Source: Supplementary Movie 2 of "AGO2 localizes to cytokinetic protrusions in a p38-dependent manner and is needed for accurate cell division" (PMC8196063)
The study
The authors examine where Argonaute 2 (AGO2), a component of the RNA-induced silencing complex, is found in cultured human cells, including in membrane protrusions. They sort the tubes joining paired cells into open-ended tubes (tunneling nanotubes) and close-ended tubes.

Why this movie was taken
It is one of two live recordings of tubes the authors class as open-ended; two others cover close-ended tubes. Living cells were transfected with a plasmid expressing AGO2 fused to GFP (green), so brightness reports the tagged, over-expressed protein. Single panel, confocal. No drug or stress treatment is mentioned. The cell line is not stated for this movie; most imaging in the paper uses the human thyroid line NTHY ori 3-1. Filming began 18 h after transfection. The file description gives 20 s intervals for 45 min, but Methods give 30 s or 1 min and the file has 54 frames, so the timing is uncertain. No clock or scale bar is visible in the first and last frames.

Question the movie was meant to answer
How is AGO2-GFP distributed in the tube between the two cells, and does this change over time?

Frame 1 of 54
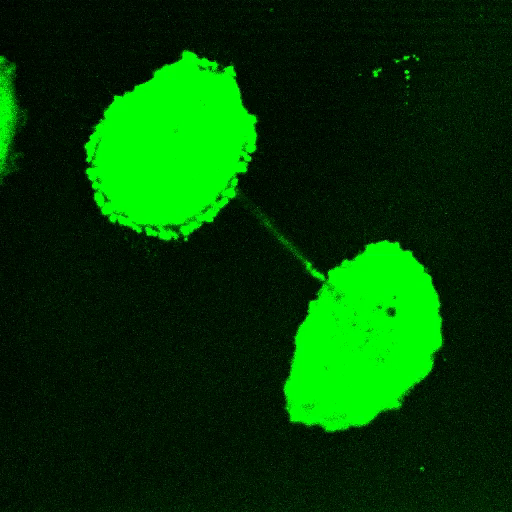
AGO2 binds microRNAs and uses them to silence matching mRNAs as the core of the RNA-induced silencing complex, working mostly in the cytoplasm. Here two cells that both express AGO2-GFP are joined by a thin, straight tube. In other work, tunneling nanotubes are actin-supported membrane bridges, often suspended above the substrate, whose continuous cytoplasm can let proteins, vesicles and organelles pass between cells. The movie asks whether AGO2 enters such a bridge and how it is spread along it over time.

At the start, AGO2-GFP is already in the tube, but far more weakly than in the cell bodies, which are saturated, so nucleus and cytoplasm cannot be compared. Signal along the tube is uneven: faint near the upper cell, stronger midway, and brightest in a short stretch beside the lower cell. That stretch may be a local accumulation of AGO2 or a wider pocket of cytoplasm, though a tube tilting out of the focal plane would also look graded. Small rounded protrusions, probably blebs or ruffles, crowd much of the upper cell's margin, while the lower cell contains AGO2-poor spots, probably vacuoles or other organelles. With both cells labelled, one frame cannot show transfer or its direction, nor prove the tube is open or exclude a leftover division bridge.

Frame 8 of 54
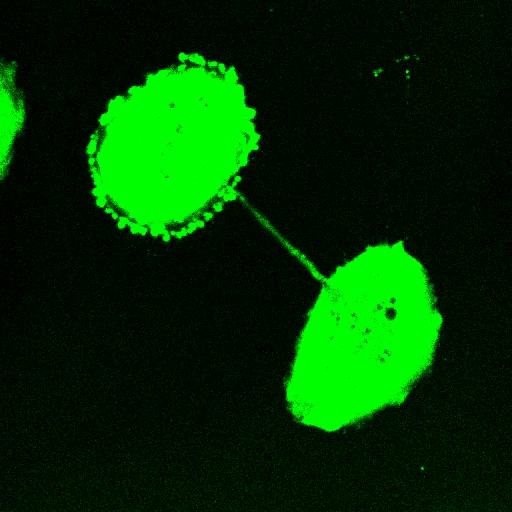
AGO2-GFP now runs along the whole tube, at nearly twice its starting level. The end beside the upper cell, barely visible at first, gains signal over several frames until the tube joins that cell's margin as a thin, continuous line. The bright stretch beside the lower cell reaches halfway up the tube in the next frame, draws back, dims, then brightens again, so no packet of AGO2 can be followed across. The gradient eases but survives: the lower part is still about two and a half times brighter than the upper part. Soluble AGO2 may be spreading through a shared cytoplasm, but the tube also sharpens as the AGO2-poor spots in both cells and the gap inside the upper cell's margin become clearer. A small focus shift or tube movement would explain much of this, and makes the initial gradient weaker evidence of local accumulation.

The upper cell's bead-like protrusions keep changing shape, as expected of an active cortex, while the tube stays straight, probably under tension. Near the lower cell, a small labelled body appears at the edge, then lies apart and fades: possibly a shed vesicle or drifting debris.

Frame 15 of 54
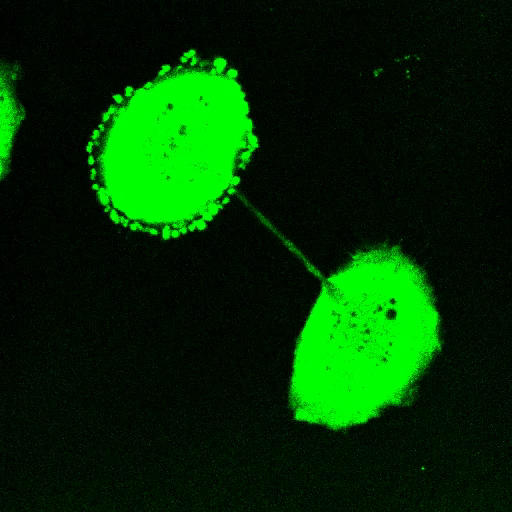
AGO2-GFP stays along the full length of the tube, and the connection neither breaks nor visibly lengthens, so the bridge is stable over this interval. Its signal peaks one frame into the interval, then falls by almost half, and the end beside the upper cell weakens most. The stronger signal toward the lower cell also eases. One brighter stretch about a third of the way from the upper cell now stands out in every frame and stays put, so it is more likely a slight thickening, a bend or a held pool of AGO2 than a moving packet. Smaller spots nearer the lower cell do not persist long enough to track and could be AGO2-containing granules or noise; directed transport is not shown. A mostly dispersed, soluble pool fits best.

The upper cell keeps remodelling its beaded rim while that rim holds its position. A dim band widens between rim and cell body, probably thin cytoplasm edged by thicker blebs or ruffles, rather than whole-cell shrinkage. The lower cell's far margins also become graded, with fine projections at its upper edge, and AGO2-poor spots grow clearer in both cells. Thinning margins could contribute, but bleaching or focus drift would also lower signal in cells and tube, so the dimming does not demonstrate AGO2 loss.

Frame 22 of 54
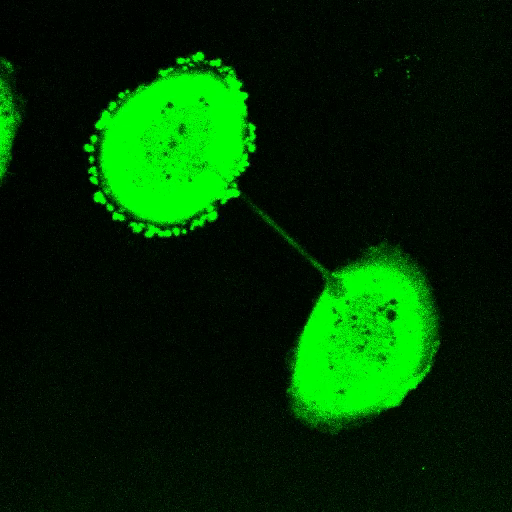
AGO2-GFP remains spread along the whole bridge. The brightening toward the lower cell is gone, leaving a thin line that is fairly even except for the same standing bright stretch a third of the way from the upper cell. Nothing can be followed toward either cell, so a dispersed pool still fits better than moving packets. The bridge bends briefly beside the lower cell, and its lower half then swings sideways by about its own width while the cells hardly move, which suits a flexible tube held mainly at its ends.

What becomes clearer is how the tube meets its cells. At the lower cell, it ends in a rounded, AGO2-poor patch inside the margin, already hinted at earlier. In the upper cell, a faint AGO2-poor line continues the tube's course into the cell body. Probably the tube's root lies over or in a groove of each cell, or a cytoskeletal bundle there excludes AGO2. In neuronal cells, some nanotubes end open while others push into the neighbour with a closed tip (PMC6341166), so neither feature proves open continuity.

Both cell centres drop further out of saturation, and a slightly AGO2-poorer oval begins to show in each. The lower cell's margins grow hazier, so focus drift, perhaps with bleaching, could explain both the dimming and the newly visible roots. A blurred labelled body drifts past the lower cell, probably debris out of focus.

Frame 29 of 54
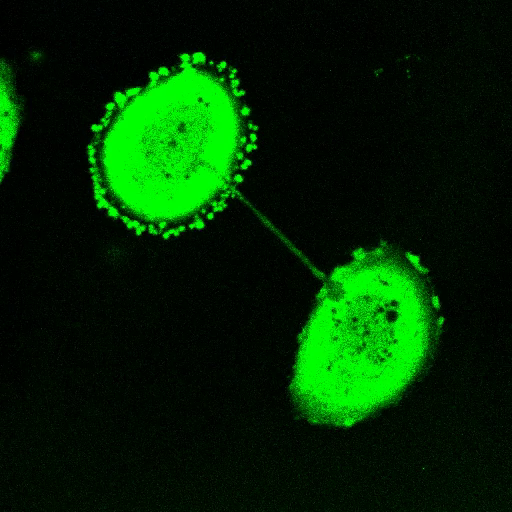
AGO2-GFP still fills the bridge as a thin line at a steady level, even as both cell centres keep dimming. The bright stretch a third of the way along persists without moving, and no patch travels toward either cell. This continues to favour a dispersed pool over packets, though it does not rule out exchange by diffusion. The lower half of the tube swings back toward its earlier line. The tube's roots persist: the AGO2-poor line in the upper cell becomes clearer and stays aligned with the tube, which now seems to cross the beaded rim toward the cell body. The rounded patch in the lower cell also stays put. Both are therefore probably real structures at the attachments, but still do not prove an open channel.

The main change is in the lower cell, whose upper and outer margins gain small AGO2-filled patches late in the interval. They probably are new blebs or ruffles like those still reshaping around the upper cell, although continuing focus drift could bring existing ones into view. In both cells the AGO2-poorer oval centre is now plain, and may be the nucleus.

Two labelled bodies appear abruptly beside the upper cell and almost vanish by the next frame. With no budding seen, they are more likely drifting vesicles or debris than AGO2 release.

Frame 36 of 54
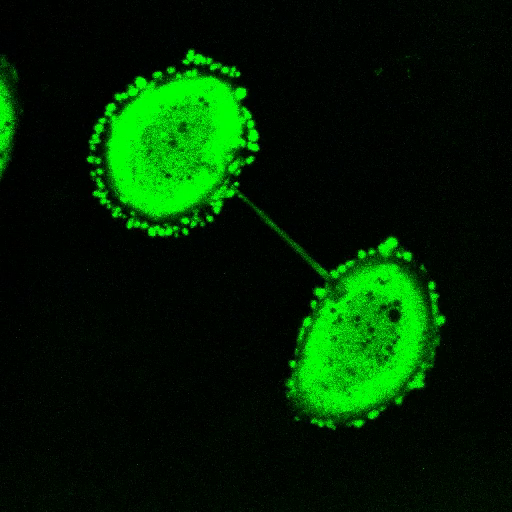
AGO2-GFP remains dispersed along the bridge as a thin line, still with the standing bright stretch nearer the upper cell and no packet to follow. The tube stays attached and almost straight while the margins at both ends remodel, so it tolerates considerable cortical activity.

The lower cell changes most. AGO2-filled lobes swell at its lower margin, then protrusions spread around the cell, some as broad crescents that later give way to separate beads. By now a nearly complete beaded rim and a dim inner band resemble those of the upper cell, which itself pushes out a side bulge that withdraws into beads. Cytoplasm is probably filling blebs or ruffles that then retract. Focus drift may help reveal the rim, but the local, sequential swelling supports real remodelling. The AGO2-poor patch at the tube's root persists, though it begins to merge with the dim band inside the new rim.

A labelled body below the upper cell is bright in some frames and absent in others as it drifts along the cell's flank, then disappears. It is probably a loose vesicle or debris floating in and out of focus.

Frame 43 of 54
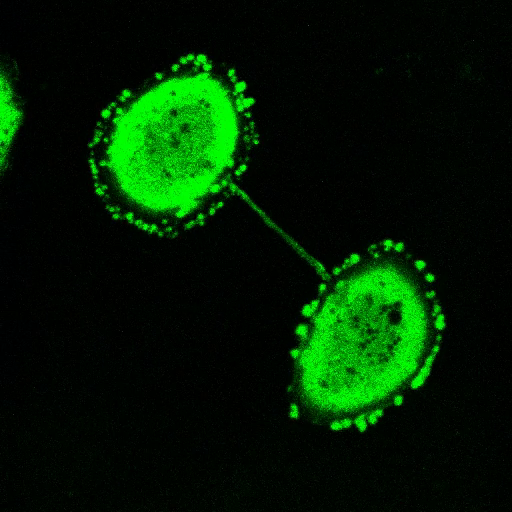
AGO2-GFP in the bridge changes pattern. Around frame 39 the third of the tube nearest the upper cell roughly doubles in signal and stays brighter, although both cells keep dimming, and the standing bright stretch below it no longer stands out. In the same frames a large AGO2-filled lobe swells at the tube's lower root and the tube's end bends into it, before the lobe shrinks to beads. The middle of the tube hardly brightens, so AGO2 was not seen passing from that lobe along the bridge. The upper part may have gained AGO2, widened or moved into focus; bleaching alone cannot make it brighter. The tube stays attached and develops a slight waviness, perhaps from a small loss of tension or tugging at its ends.

Both cortices stay active. In the lower cell, AGO2-filled lobes swell at the lower corner, then a long crescent forms along the tube-facing flank and is replaced by separate beads by the next frame, while another crescent persists on the opposite flank. This repeats the earlier cycle, probably cytoplasm filling and leaving blebs or ruffles. The upper cell's beads become finer and the band inside them darker, suggesting thinner margins or further focus drift.

The AGO2-poor patch at the lower root has largely merged with its surroundings, and the upper cell's AGO2-poor line is also harder to see. I earlier called both probably real attachment structures; they now look less fixed, perhaps shallow or focus-dependent.

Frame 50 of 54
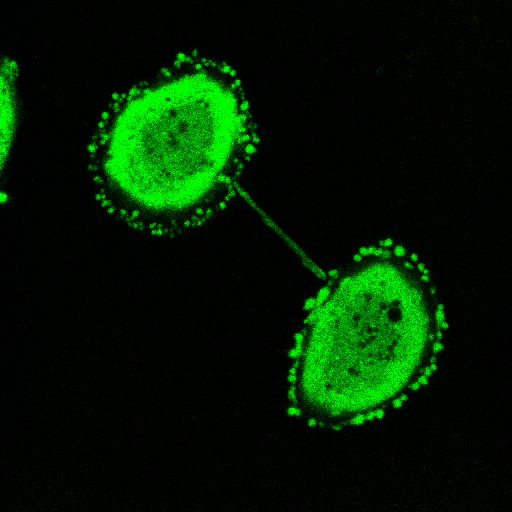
AGO2-GFP still fills the bridge, brightest over the third next to the upper cell although that excess eases by the end of the interval, and no spot moves steadily toward either cell. The tube stays attached and gently wavy, and does not go slack.

The lower cell's cortex supplies a useful comparison. A long AGO2-filled crescent forms right beside the tube's root, breaks into beads, and a shorter one swells there again several frames later; between them, lobes bulge and shrink on the lower corner and opposite flank. The adjoining stretch of tube does not brighten clearly with either swelling, so these local cytoplasmic surges do not visibly drive AGO2 along it, although slow diffusion would go unseen.

The dimmer centre inside a bright ring, which has been emerging in both cells as saturation eases, is now distinct, most sharply in the upper cell. This may be an AGO2-poorer nucleus, matching AGO2's mainly cytoplasmic role, although AGO2 also works in nuclei (PMC4911916). Focus or cell thickness could also produce it without a nuclear marker.

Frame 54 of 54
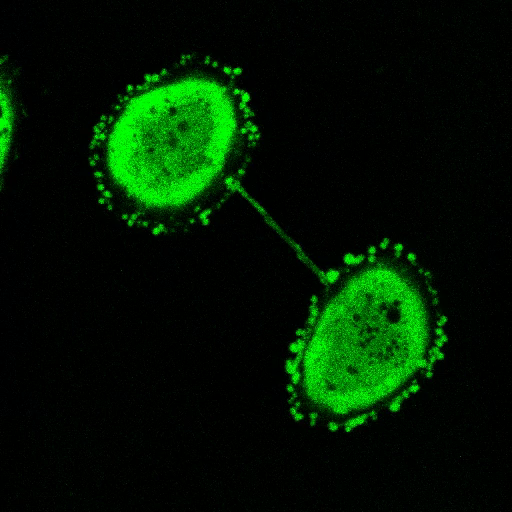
AGO2-GFP still fills the intact bridge in the last frame. Slightly brighter spots, the clearest about three-quarters of the way toward the lower cell beside a small bend, appear too late to follow, so the movie ends favouring a dispersed pool over visible packets. With both cells labelled throughout, it shows AGO2 inside the tube but cannot show net transfer.

Cortical remodelling continues: an AGO2-filled lobe swells at the lower cell's bottom corner, lasts about two frames, then gives way to beads. At the tube's lower root, a row of small beads is replaced by one large bead, without clear brightening along the tube. The upper root also ends in a bright bead, and the patch that linked it to the cell body at frame 50 is gone. Any continuity there may run through thin or out-of-focus cytoplasm, so an open end remains unproven.

The dim centre persists in both cells. In the upper cell it is a sharp oval with a few dark spots, as a nucleus with nucleoli might look; in the lower cell its many AGO2-poor spots make my nuclear reading less certain, since some could be overlying vacuoles.

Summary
AGO2-GFP occupies the cytoplasm of two cells and the thin bridge joining them, at a lower level in the bridge than in the cell bodies. Times are best given as frames: 54 frames span about 18 min at 20 s intervals, but the stated duration is 45 min. At frame 1 the bridge signal is graded and brightest beside the lower cell. It rises to a peak at frame 9, halves by about frame 15 and loses its gradient by about frame 20, partly perhaps because focus changed. From about frame 39 the third next to the upper cell roughly doubles. The bridge stays attached throughout, swings sideways by about its own width between frames 14 and 28, and becomes slightly wavy from about frame 40.

Both cortices remodel, probably as cytoplasm fills and leaves blebs or ruffles. The upper cell has a beaded rim from the start. The lower cell gains patches by frame 29, a nearly complete rim by frame 36, and repeated lobes and crescents until frame 54. Each cell's bright inner area falls by about two-fifths while the upper cell's rim hardly moves. Signal falls in both cells, and a dimmer, possibly nuclear centre emerges from about frame 20. Bleaching or focus drift could contribute, since detached dots and background fade too, so AGO2 loss is not shown.

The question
The movie answers this partly. AGO2-GFP is present along the tube from start to end, weaker than in the cells. Its distribution changes from a gradient toward the lower cell, through a fairly even line with one stationary brighter stretch a third of the way from the upper cell (frames 9-36), to a tube brightest near the upper cell (most of frames 39-54). That late rise happens while the cells dim, so bleaching alone cannot explain it; a move into focus, a wider tube or local AGO2 gain could. Brief bright spots appear, but none can be followed across. A moving packet that added about 60% of the tube's mean signal should have been detected, whereas one adding 30% could have been missed. This favours a mostly dispersed pool over large packets. Both cells are labelled from the start, so transfer and its direction cannot be judged, and neither root proves an open end.

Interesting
1. The lower cell acquires a beaded rim like its partner's, but later. In the companion recording of open-ended tubes, a cell with no visible tube to the pair also shows a beaded rim, dim inner band and dimmer centre, so a bridge does not seem to be needed. Response to illumination, a shared culture condition or focus drift remain possible. I am fairly confident of remodelling, not of its cause. Z-stacks with membrane and actin markers and lower light doses would test this.

2. A lobe swells at the lower root at frames 39-40 just as the far, upper third of the tube brightens, without clear brightening in the middle; later crescents beside the root (frames 44 and 49) do not clearly brighten the adjoining tube. The first pairing may be coincidence or tube movement, and cortical pressure may not drive much AGO2 along the bridge. Confidence is low. Bleaching the tube or photoactivating AGO2 in one cell, with soluble GFP as a control, would measure exchange.

3. Rows of labelled dots lie apart from the cells at frame 1 and fade in place, nearly gone by about frame 46. They could be membrane remnants left by a migrating cell, or debris; confidence is low. Tracking cells beforehand with membrane and migrasome markers would distinguish these, and z-stacks would show whether they bleach or leave focus.

